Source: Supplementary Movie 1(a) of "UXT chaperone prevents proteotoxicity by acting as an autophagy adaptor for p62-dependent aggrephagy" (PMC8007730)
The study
The authors study UXT, a prefoldin-like chaperone that binds the autophagy receptor p62, and test what it does in cells burdened with misfolded, aggregating proteins. They use cell lines, primary mouse neurons and Xenopus tadpoles.

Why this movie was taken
It is the control for a test of UXT overexpression in neurons. Dorsal root ganglion (DRG) neurons from day 13.5 mouse embryos were cultured, transduced with lentivirus carrying mCherry alone, and two days later treated with 2.5 µM MG132, a proteasome inhibitor. A companion movie (b) shows neurons given mCherry-UXT. Single panel, differential interference contrast (DIC, grey); no fluorescence is shown. Red asterisks mark transduced cells, identified from mCherry images taken at the end. Arrowheads were added by the authors to point out events in transduced (red) and non-transduced (white) cells. One frame every 20 min for 28 h after MG132; the printed clock runs from 00:00 to 28:00 (read as h:min). No scale bar in the frames.

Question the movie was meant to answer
Does the appearance of control DRG neurons change during proteasome inhibition, and if so, how, when and in which cells?

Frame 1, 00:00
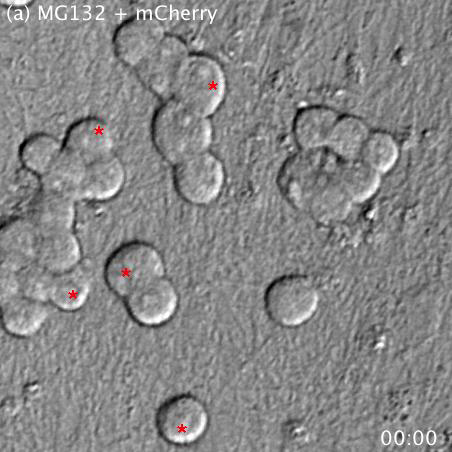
These are embryonic mouse sensory neurons, whose round cell bodies sit singly, in pairs and in tight clusters, as they would pack together in a ganglion. The fine, streaky texture between them is probably a mat of their axons, though DIC does not resolve single axons clearly here.

Neurons no longer divide, so they cannot dilute damaged protein and must destroy it. The proteasome degrades most ubiquitin-tagged misfolded protein, while autophagy, through receptors such as p62, takes up material that has clumped. MG132 blocks the first route, so ubiquitinated protein should build up and load the second. In other cells this yields aggregates and, if prolonged, apoptosis. The five asterisked neurons carry mCherry alone, so they should have no added chaperone capacity, and their unmarked neighbours serve as an internal check on transduction.

At the start of the recording most neurons look healthy: their outlines are smooth and convex, without blebs, and the cytoplasm is fairly even, with a faint rounded interior in some that may be the nucleus. One unmarked cluster already contains pitted, granular material, perhaps from a stressed or dying cell, so not all later damage there can be blamed on MG132. DIC cannot show protein aggregates directly, only changes in cell shape and texture.

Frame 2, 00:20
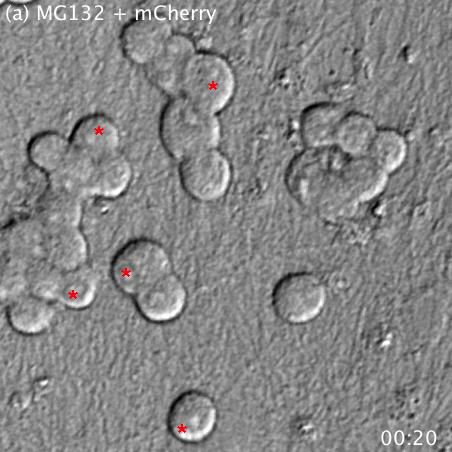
The neurons show no visible response to MG132 after 20 minutes. Transduced and unmarked cell bodies alike keep smooth, rounded outlines without blebs or shrinkage, and neighbours stay pressed together in the same pairs and clusters. Cells and background move together, so this is field drift rather than migration; the asterisks stay fixed, so each must be followed with its original neuron.

This quiet start does not mean the proteasome is still working. In other cells MG132 enters and inhibits it within minutes to an hour or so, but harm follows only as undegraded protein accumulates, and chaperones and autophagy probably absorb the early excess. Any such build-up would be invisible here.

The already pitted unmarked cluster looks slightly different inside, but a small focus change could explain that, and its outline holds.

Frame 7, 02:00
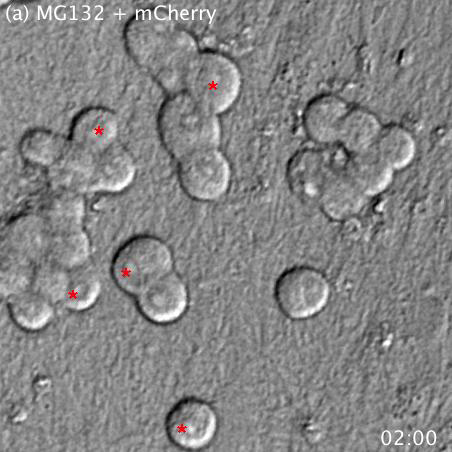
The neurons are still coping two hours into MG132: all five transduced cells and most unmarked ones keep smooth, full outlines, with no blebbing or shrinkage. Undegraded protein is probably building up by now, while chaperones and autophagy hold off visible harm, but DIC shows neither process.

The living clusters do shift slightly. In the cluster with pitted material, the lower neurons gradually stand out as separate rounded lobes, and the two unmarked neurons at the end of the chain come to share a smoother outline. Cell bodies probably settle against one another as adhesion and axon tension change, though slight refocusing could contribute. Such movement needs no proteasome effect to explain it.

The pitting now looks confined to one side and the centre of that cluster, where a bright granule has become more compact, while adjoining neurons stay smooth. The material could be a cell already in decline at the start, or debris lying on intact neurons; either way, damage is not spreading through the cluster.

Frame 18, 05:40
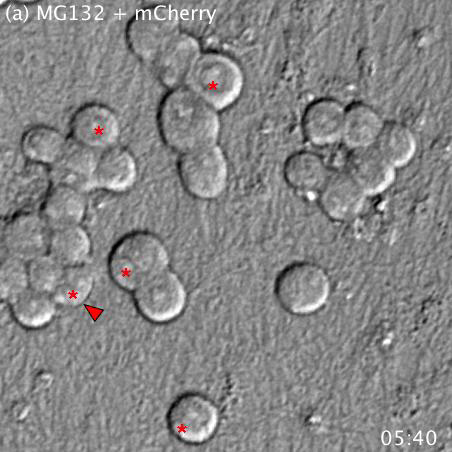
The first transduced neuron begins to fail between about 05:00 and 05:40. This mCherry cell, at the edge of a large cluster, kept a full outline and strong edge relief for hours, then its free side flattens and draws in slightly and the relief fades; the authors' arrowhead marks it from 05:00. DIC relief depends on cell thickness and density, so the neuron is probably losing volume and thinning. No bleb is visible yet, so the type of death stays open. The delay fits slow build-up of undegraded protein, but one cell cannot separate MG132 from chance loss.

The other four transduced neurons and most unmarked ones stay smooth. Many clustered cell bodies stand out more separately, perhaps rounding up as adhesion loosens, though refocusing could contribute.

In the cluster that began pitted, one pitted side now shows a smooth, rounded neuron with the bright granule at its edge. The material there was therefore probably debris on or beside a living cell, although pitting persists at the cluster's centre.

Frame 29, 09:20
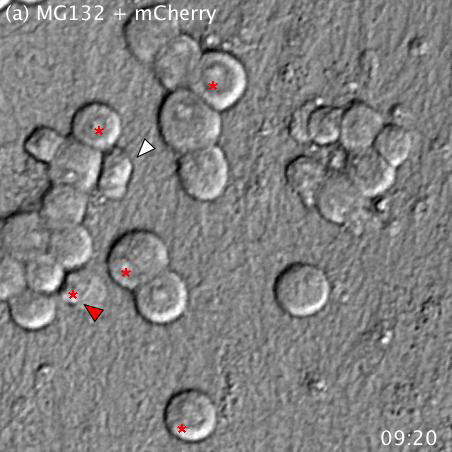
Neurons are now dying one by one in a repeated order: shrink, pull away from neighbours, lose relief, then bleb. The arrowheaded mCherry neuron separates from its neighbour by 06:20 and contracts until about 07:00. At 07:40 it pushes out a small, pale, rounded bleb, which grows until about 09:20 beside the shrunken cell body.

The arrowheaded unmarked neuron is condensed by 07:00 and grows smaller and denser until 08:40. It loses relief at 09:00, and by 09:20 a pale bleb emerges from its free end. In the separate cluster, one unmarked neuron shrinks by 08:00 and then carries a pale bleb, while another contracts from about 08:20 and turns irregular and granular by 09:20. A further unmarked neuron has just become angular, perhaps starting the same course.

Shrinkage followed by blebbing suggests apoptosis, with caspases cutting the cytoskeleton. No caspase is shown here, but in a companion recording of MG132-treated DRG neurons a cell that condensed and then blebbed stained for cleaved caspase-3 after fixation. Deaths among unmarked cells make transduction an unlikely sole cause; the delay fits proteotoxic overload. Four transduced neurons remain smooth, so tolerance varies between cells.

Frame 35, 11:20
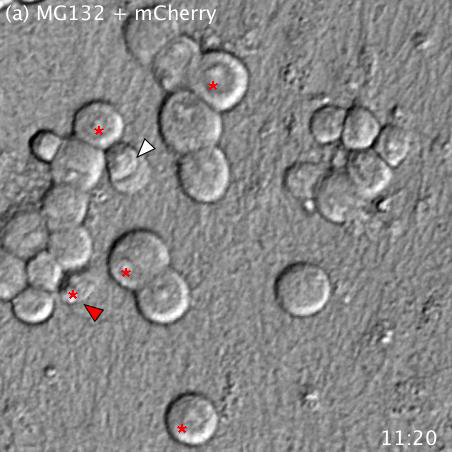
The dying neurons are now at different stages, and failure spreads through the separate cluster. The arrowheaded unmarked neuron's pale bleb swells over about two hours and comes to partly surround its dense remnant. Such slow, lasting swelling suggests membrane lifting off the cytoskeleton and fluid entering, perhaps late in apoptosis; quick apoptotic blebs could be missed at 20-minute intervals.

In the separate cluster, one neuron draws away from its neighbours by 10:20, stays compact with strong relief to 11:00, and by 11:20 is blurred and granular. As it fails, the neuron above it contracts sharply at 11:20, and a smaller neighbour loses its edge relief. The earlier bleb there disappears, leaving a compact cell body, and the granular neuron flattens and fades.

The angular unmarked neuron in the large cluster has shrunk into a small, dense sphere, supporting the guess that it was starting to die. Another there draws away by 10:20, develops a sunken centre that is deepest at 11:00, and loses relief by 11:20.

The arrowheaded mCherry neuron's bleb fades, leaving a small, low-relief body, while the other four stay full and smooth. The spread of onset times probably reflects different reserves for handling undegraded protein.

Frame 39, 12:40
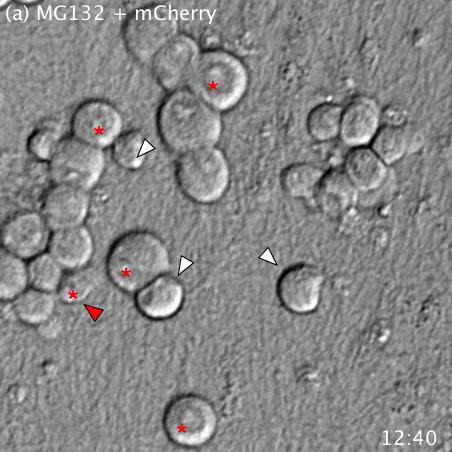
Two more unmarked neurons switch abruptly from coping to dying, one solitary and one paired with an mCherry cell. Both are full and smooth at 11:40. By 12:00 the solitary neuron has shrunk and gained a notch on one side, while the paired one has contracted, with a sharp groove along its contact. Both then stay compact with strong relief. Such fast condensation after hours of stability suggests a threshold, probably caspase activation followed by ion and water loss and actomyosin contraction. The solitary neuron shows that touching a dying neighbour is not required, and the mCherry partner stays smooth.

Older casualties advance. The first arrowheaded unmarked neuron becomes angular, then its bleb disappears by 12:20, probably ruptured or collapsed, leaving a small remnant. The small dense sphere loses relief as pale material appears beside it. Pale blebs also emerge from a neuron at the large cluster's edge and from the separate cluster, so condensation followed by blebbing recurs. Four mCherry neurons still hold their shape.

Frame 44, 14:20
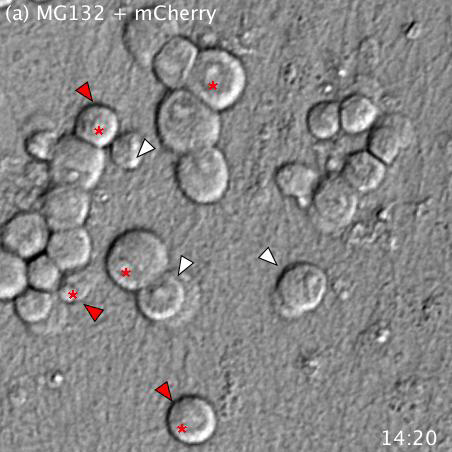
Two more mCherry neurons now start to fail, so mCherry alone does not protect these cells. The one at the top of the large cluster contracts clearly by 13:40, losing about a sixth of its diameter by 14:00, just after the authors' arrowhead appears. The solitary one shrinks by less than a tenth and gains edge relief, so its fate is less certain. The other two mCherry neurons remain full. At 13:40 the unmarked neuron pressed against one of them, near the top of the central chain, also contracts, gaining a sharp outline that it keeps.

The two unmarked neurons that condensed by 12:00 now leave that state at different times. The paired one loses relief between 13:00 and 13:20, then grows a pale bleb around its far side, while its mCherry partner stays smooth. The solitary one stays notched until 13:40, then turns granular and lobed by 14:00 and pushes out a bleb. Its apparent refilling is probably swelling rather than recovery: as ATP and membrane integrity fail, water may enter and lift membrane off a weakened cytoskeleton. In the separate cluster, one neuron abruptly becomes pale and granular at 13:20–13:40, and another contracts into a rounder body, so losses continue.

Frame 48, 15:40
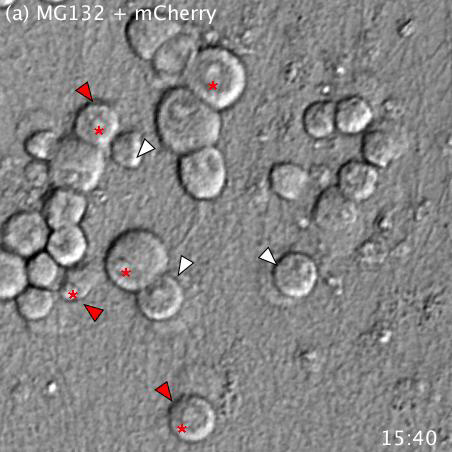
Both mCherry neurons that were contracting at 14:20 now pass into the pale, granular stage. The solitary one loses relief first, at 14:40, and keeps fading while it shrinks further, so its slight contraction was probably the start of death; no bleb stands out from the background around it. The one atop the large cluster follows, fading between 15:00 and 15:40. The other two mCherry neurons remain full.

The solitary unmarked neuron supports my swelling interpretation: its bleb spreads into a faint halo by 15:20, which then largely disappears, leaving a smaller, rounded, granular body. The paired neuron's bleb fades too. Fluid-filled blebs have probably ruptured or collapsed, though DIC cannot show membrane leakage.

New condensation continues among unmarked cells. Two touching neurons in the large cluster become compact by 15:20, one deeply grooved, and the end neuron of the central chain contracts sharply between 15:20 and 15:40. Near the top of that chain, the neuron beside an intact mCherry cell, compact since 13:40, now loses relief and bulges, with pale material emerging at one end. This staggered recruitment still fits individual tolerance thresholds, although damage between neighbours could contribute.

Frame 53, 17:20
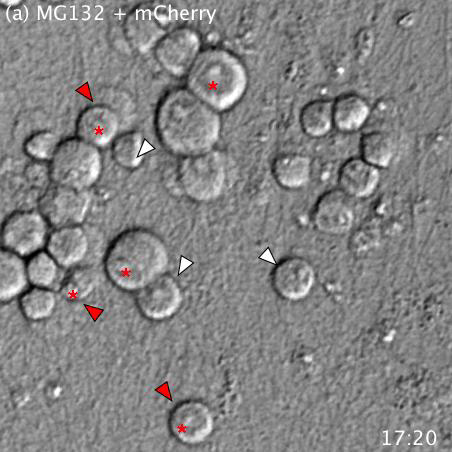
The unmarked neurons that condensed around 15:20–15:40 now leave that state, and the change is abrupt. The end neuron of the central chain stays compact until 16:40, then by 17:00 is pale and granular, and by 17:20 has a faint halo. In the large cluster, the grooved neuron fades by 16:20 and its touching partner by 16:40. Condensation therefore lasts roughly an hour or more, while the next step takes 20 minutes or less. A sudden failure of the membrane or of ion pumping would explain this, though DIC cannot tell them apart. The topmost neuron of the central chain takes the same two steps: its edge sharpens from about 15:40, and between 17:00 and 17:20 it turns pale and ragged, with pale material outside it.

The arrowheaded mCherry neuron atop the large cluster swells a pale bleb from about 16:20, following the same course as unmarked cells. The solitary mCherry neuron is left with a crisp, rounded outline about a sixth narrower than before it failed, as several earlier unmarked casualties are. These are probably shrunken remnants rather than recovering cells. Two mCherry neurons and the large unmarked neuron in the central chain remain full.

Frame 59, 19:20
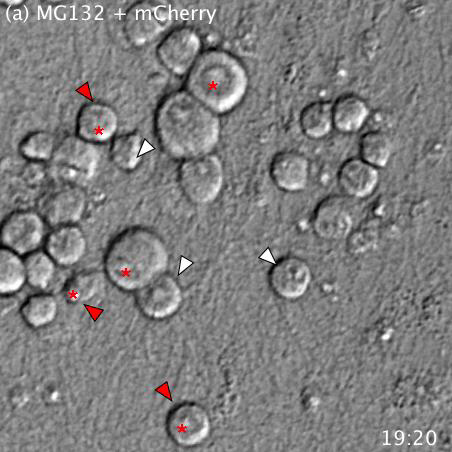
Death continues through the large cluster, where an unmarked neuron that had outlasted most neighbours goes through the same two steps. Just below the arrowheaded mCherry neuron, it tightens and gains edge relief from about 17:20–17:40, stays compact to 18:40, then by 19:00 is pale and granular. Again, about an hour of condensation ends within one 20-minute interval, as expected if ion pumping or the membrane fails suddenly. A smaller unmarked neuron lower in the cluster, already compact, becomes uneven with a small knob at its edge by 19:00. A neuron at the cluster's far edge, only partly in view, gains strong edge relief from about 19:00, probably beginning to condense.

Earlier casualties reach the remnant stage. The halos fade around the arrowheaded mCherry neuron and the end neuron of the central chain, leaving smaller, sharply outlined bodies; probably their blebs collapsed.

Two mCherry neurons and the large unmarked neuron between dying cells remain full. One of these mCherry cells has touched its dying or dead partner for about seven hours, so contact alone does not kill quickly, and individual tolerance still fits best.

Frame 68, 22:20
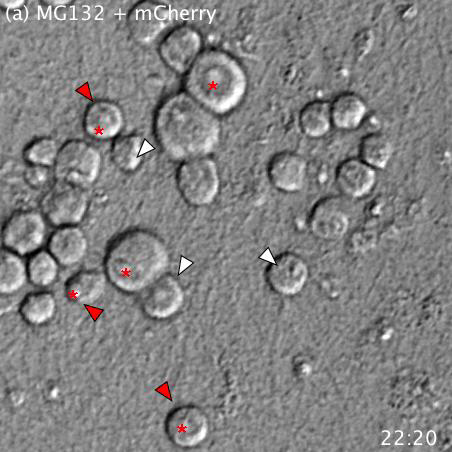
One more neuron dies early in this interval, and then the culture falls quiet. The unmarked neuron at the edge of the large cluster, partly out of view, tightens until its relief peaks at 20:20, then is pale and granular by 20:40. Again, well over an hour of condensation ends within one 20-minute interval, so the sequence holds even for this late casualty. No other neuron clearly starts to die by 22:20.

The other recent casualties settle into remnants. The unmarked neuron that turned pale and granular by 19:00 keeps a diffuse margin until about 20:20, regains a defined edge by 20:40 and is sharply outlined by 21:20. The one below it and the small knobbed one firm up similarly, without refilling to their earlier size. This is probably post-mortem: blebs collapse and the remaining proteins may gel or cross-link into a stiff body, although slight refocusing could contribute. The first arrowheaded mCherry cell also becomes better defined; a sharper outline is not evidence of recovery.

Two mCherry neurons and the large unmarked one stay full and smooth. The lull suggests that most vulnerable cells here have already died. The survivors may have more proteostatic reserve, and since one is unmarked, mCherry need not explain their survival.

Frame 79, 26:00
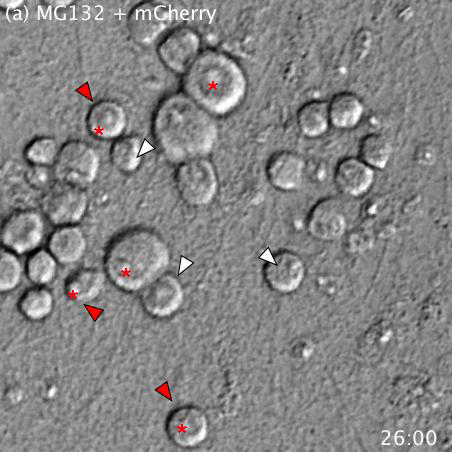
The culture stays in the plateau reached after 20:40: no further neuron clearly condenses, blebs or turns granular. Two mCherry neurons and the large unmarked one between dying cells keep full outlines, including the mCherry cell still touching its dead partner. Full shape suggests intact membranes and volume control, but not normal function or an absence of aggregates.

More than five hours without a clear new death supports differing tolerance, since deaths had been coming every hour or two. MG132 is reversible and can lose activity in culture, so partial proteasome recovery could also spare the survivors. In the companion mCherry-UXT culture, however, some neurons still condense and bleb after 22:00, so the toxic effect had not worn off everywhere, although those cells could have been committed earlier. DIC cannot separate these explanations.

The dead neurons neither refill nor disappear. Their small, firm bodies stay attached in the same groups, and only slight texture changes occur, within what refocusing could produce. In developing ganglia, satellite glia engulf apoptotic neurons (PMC6987110); no such clearance is visible here, probably because few phagocytic cells are present.

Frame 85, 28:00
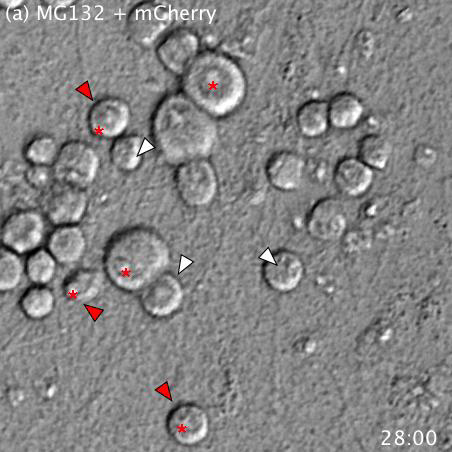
The culture ends in the same plateau: no further neuron condenses, blebs or turns granular by 28:00. Two mCherry neurons and the large unmarked one remain full, while the dead cells persist as small, firm bodies. The arrowheaded mCherry remnant atop the large cluster shifts slightly from its neighbours, probably because it is loosely attached.

Over 28 hours, three of five mCherry neurons and most unmarked ones died, starting after about five hours and ending by 20:40. The usual course was condensation, sudden loss of relief, blebbing and a shrunken remnant. This fits overload by undegraded protein with cell-to-cell tolerance, but without untreated neurons here the movie cannot assign every death to MG132.

Because transduction was scored at the end, the three dead mCherry cells must have kept detectable mCherry. This tempers my rupture reading: leakage was probably incomplete, or protein was trapped inside. Conversely, some "unmarked" dead cells could be transduced neurons that lost their mCherry.

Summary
Neurons cannot dilute damaged protein by dividing, so they depend on proteasomes, chaperones and autophagy. MG132 blocks the first, and undegraded protein should accumulate, though DIC shows only the consequences. These embryonic sensory neurons kept full, smooth cell bodies for about five hours, probably buffered by the other routes. The first mCherry neuron began shrinking at 05:00–05:40 and blebbed from 07:40; others then failed one by one until 20:40. Most followed a similar course: condensation, often for an hour or more, abrupt loss of relief within about 20 minutes, a pale bleb or halo in many, then a small, firm remnant. This resembles apoptosis followed by loss of volume control. No marker is shown here, but in a companion recording of MG132-treated DRG neurons a cell that condensed and blebbed stained for cleaved caspase-3. From 20:40 to 28:00 no new death was clear, and two mCherry neurons and one large unmarked neuron kept their shape. Staggered onset suggests that each cell has its own tolerance, although neighbours or fading inhibitor could contribute.

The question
Yes: control neurons change markedly, and the movie shows clearly how and when. Cells full at 00:00 are mostly intact at 05:40, apart from the first arrowheaded mCherry neuron. By 14:20 condensed and blebbing cells coexist, by 20:40 all but a few are remnants, and 28:00 shows the same plateau. Three of five mCherry neurons and most unmarked ones died, so mCherry alone does not prevent death. The cause is answered only partly: without untreated neurons, MG132 cannot be blamed for every death. Five marked cells are too few to compare death rates, marking at the end could miss cells that lost mCherry, and aggregates are invisible here.

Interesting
1. The three clear survivors are among the largest cell bodies, but the margin is small: the solitary unmarked neuron, nearly as wide, died. Size could reflect sensory subtype, maturity or greater proteostatic reserve. Low confidence: there are three cells, and overlapping bodies could look like one. Test by measuring starting size against survival in many neurons, with TrkA, TrkB and TrkC staining and a proteasome-activity probe.

2. Condensed neurons hold their shape, then lose relief abruptly. This could mark failure of ion pumping or the membrane after caspase activation. The sequence is fairly certain, the mechanism is not; cleaved caspase-3 staining at a companion recording's end cannot say at which step caspases act. Test with caspase-3/7, ATP and membrane-permeability reporters at one-minute intervals, with and without caspase or necroptosis inhibitors.

3. Dead neurons regain sharp outlines and persist, and three still had detectable mCherry at the end. Gelled or cross-linked protein may trap mCherry, or leakage may be incomplete. Moderately sure of persistence, unsure of cause. Test with mCherry photobleaching, permeability dye, ubiquitin and p62 staining, and added satellite glia to test clearance.

